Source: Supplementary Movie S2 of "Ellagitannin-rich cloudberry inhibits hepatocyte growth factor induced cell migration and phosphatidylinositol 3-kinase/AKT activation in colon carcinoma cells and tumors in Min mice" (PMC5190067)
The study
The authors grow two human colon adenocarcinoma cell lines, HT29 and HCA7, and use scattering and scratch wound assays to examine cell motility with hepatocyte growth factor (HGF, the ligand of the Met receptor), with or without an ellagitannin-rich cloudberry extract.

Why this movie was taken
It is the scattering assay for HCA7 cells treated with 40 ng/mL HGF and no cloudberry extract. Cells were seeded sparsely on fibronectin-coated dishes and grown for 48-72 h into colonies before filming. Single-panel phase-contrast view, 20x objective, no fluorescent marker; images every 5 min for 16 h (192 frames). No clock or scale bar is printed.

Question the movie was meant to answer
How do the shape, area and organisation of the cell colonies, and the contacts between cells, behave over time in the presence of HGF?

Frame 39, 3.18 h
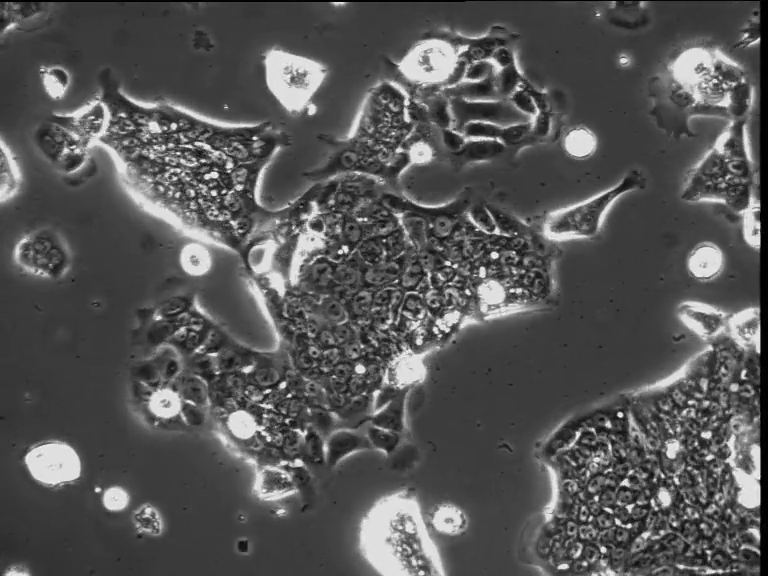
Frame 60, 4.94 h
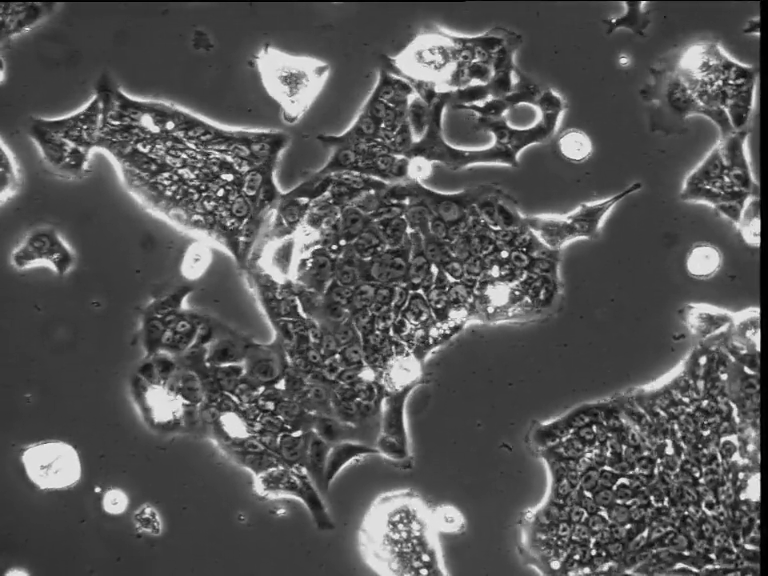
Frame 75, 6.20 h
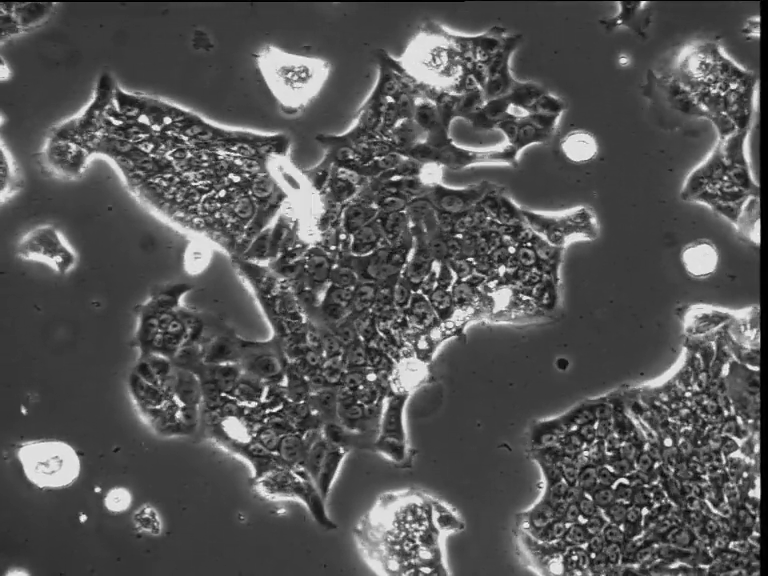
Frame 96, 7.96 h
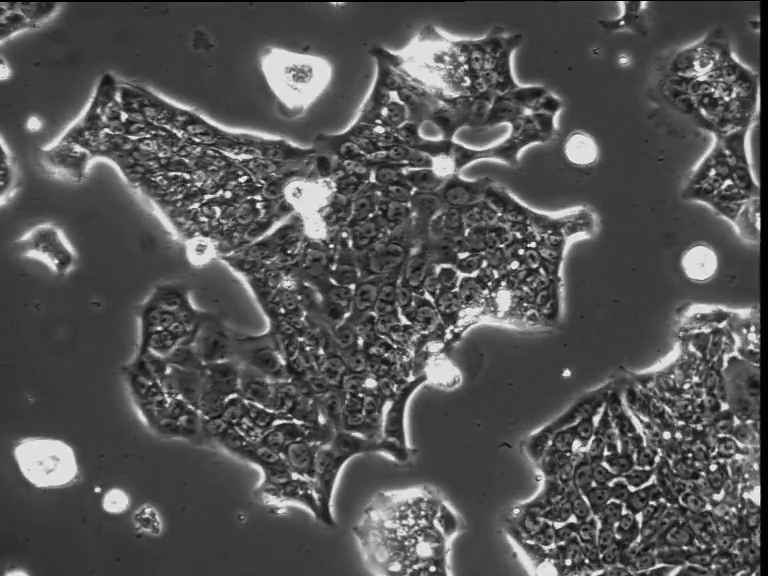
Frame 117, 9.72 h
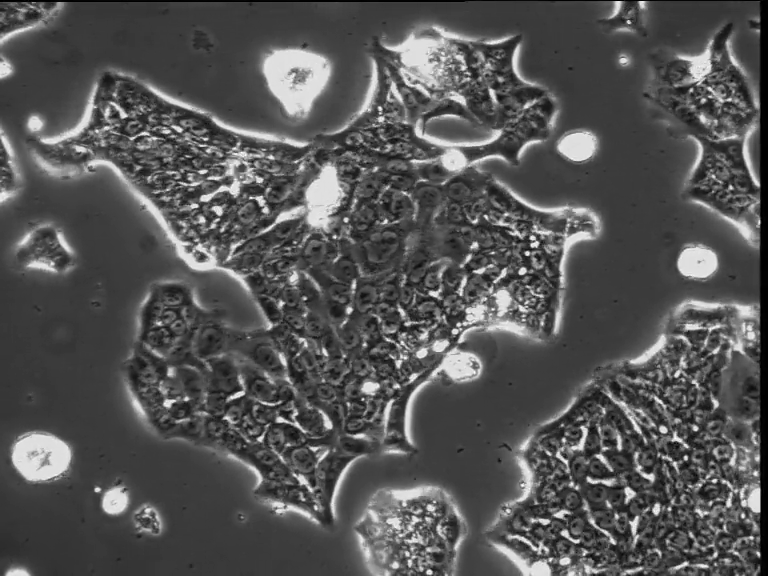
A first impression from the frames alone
The same seam inside one island opens, heals and opens again several times. Seen: round holes open by about 4.0 h and narrow by 6-8 h. A further hole opens and merges with the surviving one by 9.1 h, and this narrows to a seam by 13.7 h. Slits then appear beside a stretched cell and snap into a new hole between 15.50 and 15.58 h, in nearly the same place. Inference: the repair leaves a persistently weak or highly loaded line, so cohesion there fails and recovers repeatedly instead of moving steadily toward scattering. Junctions may re-form incompletely, or the cells may sit between two contractile groups (the thick upper cells and the central colony). The notes describe each event, but recurrence at one site is a separate observation. One island cannot show whether this is general.

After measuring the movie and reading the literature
Neighbouring holes, not one seam repeatedly reopening
In one growth-factor-treated colon cancer colony, four holes appeared along one belt of cells over 16 hours, but none was shown to reopen at a fully healed junction: the main hole stayed open for about ten hours, and the last hole began beside it, where a stretched cell let go.

What could not be tested comes first: there is no untreated film, no force or cadherin readout, and too few events for a random-position test. The cause is therefore inference. What the pixels show is narrower than the finding: 4 of 4 holes are real, but 0 of 4 is a demonstrated reopening of a fully closed junction, and 1 of 4 is a possible one. This field is the HCA7 + HGF field of Fig 1B, and no spliced or duplicated frames were found.

At about 3.4 h a flat strip of cells in the upper island lets go at both ends, giving a large left hole and a smaller right one. The right hole closes by about 7 h and stays closed. The left hole is not seen to close: exposed substrate is continuous from about frame 42 to 145 in a kymograph, and a halo-lined remnant is visible to about frame 163, 13.6 h. The apparent healing at 6-8 h is partial narrowing. The hole added at about 7.7 h lies some 55 px to the left and merges with the still open one around frames 106-112: enlargement, not reopening.

The last hole is the only candidate. A slit is seen at frame 157 about 20 px below the closed line, beside a stretched cell. It meets the old seam at frames 176-179, and the cell lets go between frames 186 and 187, the largest change in that region of the film.

Against my reading: tracking places that cell beside the closing tip, the bright seam joins the new slit, and four openings crowd into one belt while only one other sudden opening was noted. A locally weak edge, or a cleft that never sealed, is not excluded.

For it: that other opening occurs in the central colony at frames 157-158, where no earlier hole was seen, slits widen in the lower colony, and the one closed HCA7 + HGF scratch shows no reopening in the frames viewed. I infer, at about 60%, that thin stretched cells in this belt let go one after another.

The paper pictures actin-edged holes in HGF-treated HCA7 cells (Fig 2B); the passages read do not discuss them. Spontaneous holes in cell sheets are known (abstracts only; no outside paper was opened). One island and one possible reopening make this of low interest. A useful test: repeated films with and without HGF, comparing closed with never-opened contacts of matched spreading.

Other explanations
1. Persistently weak healed junction (first reader), about 15%. For: C bordered A's closing tip, the seam joins N's slit, openings cluster. Against: N's first slit lies about 20 px off the seam; R (1 of 1 fully closed hole) did not reopen in the remaining ~9 h; A is not seen closed before 13.6 h; a sudden opening occurs elsewhere; the one closed HCA7+HGF scratch shows no reopening. A scratch seam is not the same thing as a small hole seam.
2. Incomplete closure: the halo-lined seam was never sealed and N is a side branch of the same gap, about 18%. For: a bright line persists over frames 161-184 and joins the slit. Against: the slit begins separately. Phase contrast cannot separate an unsealed cleft from two thick cell edges.
3. C rounds for another reason (entry to division, death) as the main cause of N, about 5%. For: a bright rounded body at frame 187. Against: C was visibly stretched for over an hour first. The film ends before its fate is known.
4. Optical or file artefact, under 2%. Hole floors are smooth and substrate-grey (mean 65-82, SD about 2-3 for A, R, N; SD 7 for small S).

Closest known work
Only the source paper was opened; no outside paper was, so novelty is judged from abstracts.
PMC5190067 (opened in part): nearest; same film, holes pictured. Left as new: the timing and the sequence of four openings.
PMC6497229 (abstract only): spontaneous endothelial gaps from force imbalance, their frequency and lifetime, mostly at three-cell corners. Differs: endothelium, no HGF.
PMC13469578 (abstract only): spontaneous persistent holes in epithelial (MDCK) monolayers, stress-triggered. Differs: simulation, soft substrate, no HGF.
PMC5379206 (abstract only): HGF and tension in spreading MDCK islands; says HGF weakens cadherin adhesion and raises contractile pulling. Differs: no reopening holes in the abstract.
Two searches aimed at recurrence at one site returned no direct match; title/abstract search only.

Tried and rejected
Automatic hole area by smooth-region tracking and ray casting: ray-cast overlays show leaks into smooth cell bodies, and smooth-region tracks jumped; both rejected. Replaced by a kymograph, which recovers A, R and N, shows S only weakly, and loses A's narrow remnant after about frame 145, so later closure is by eye. Drift, duplicates, splices: no sign found, apart from one inconsistent debris patch. Site identity tested by tracing where the slit began and tracking cell C. Other openings sought by eye in this film and five others. Not run: random-position test, registered hole area, untreated control; the call limit is reached and no untreated film exists.

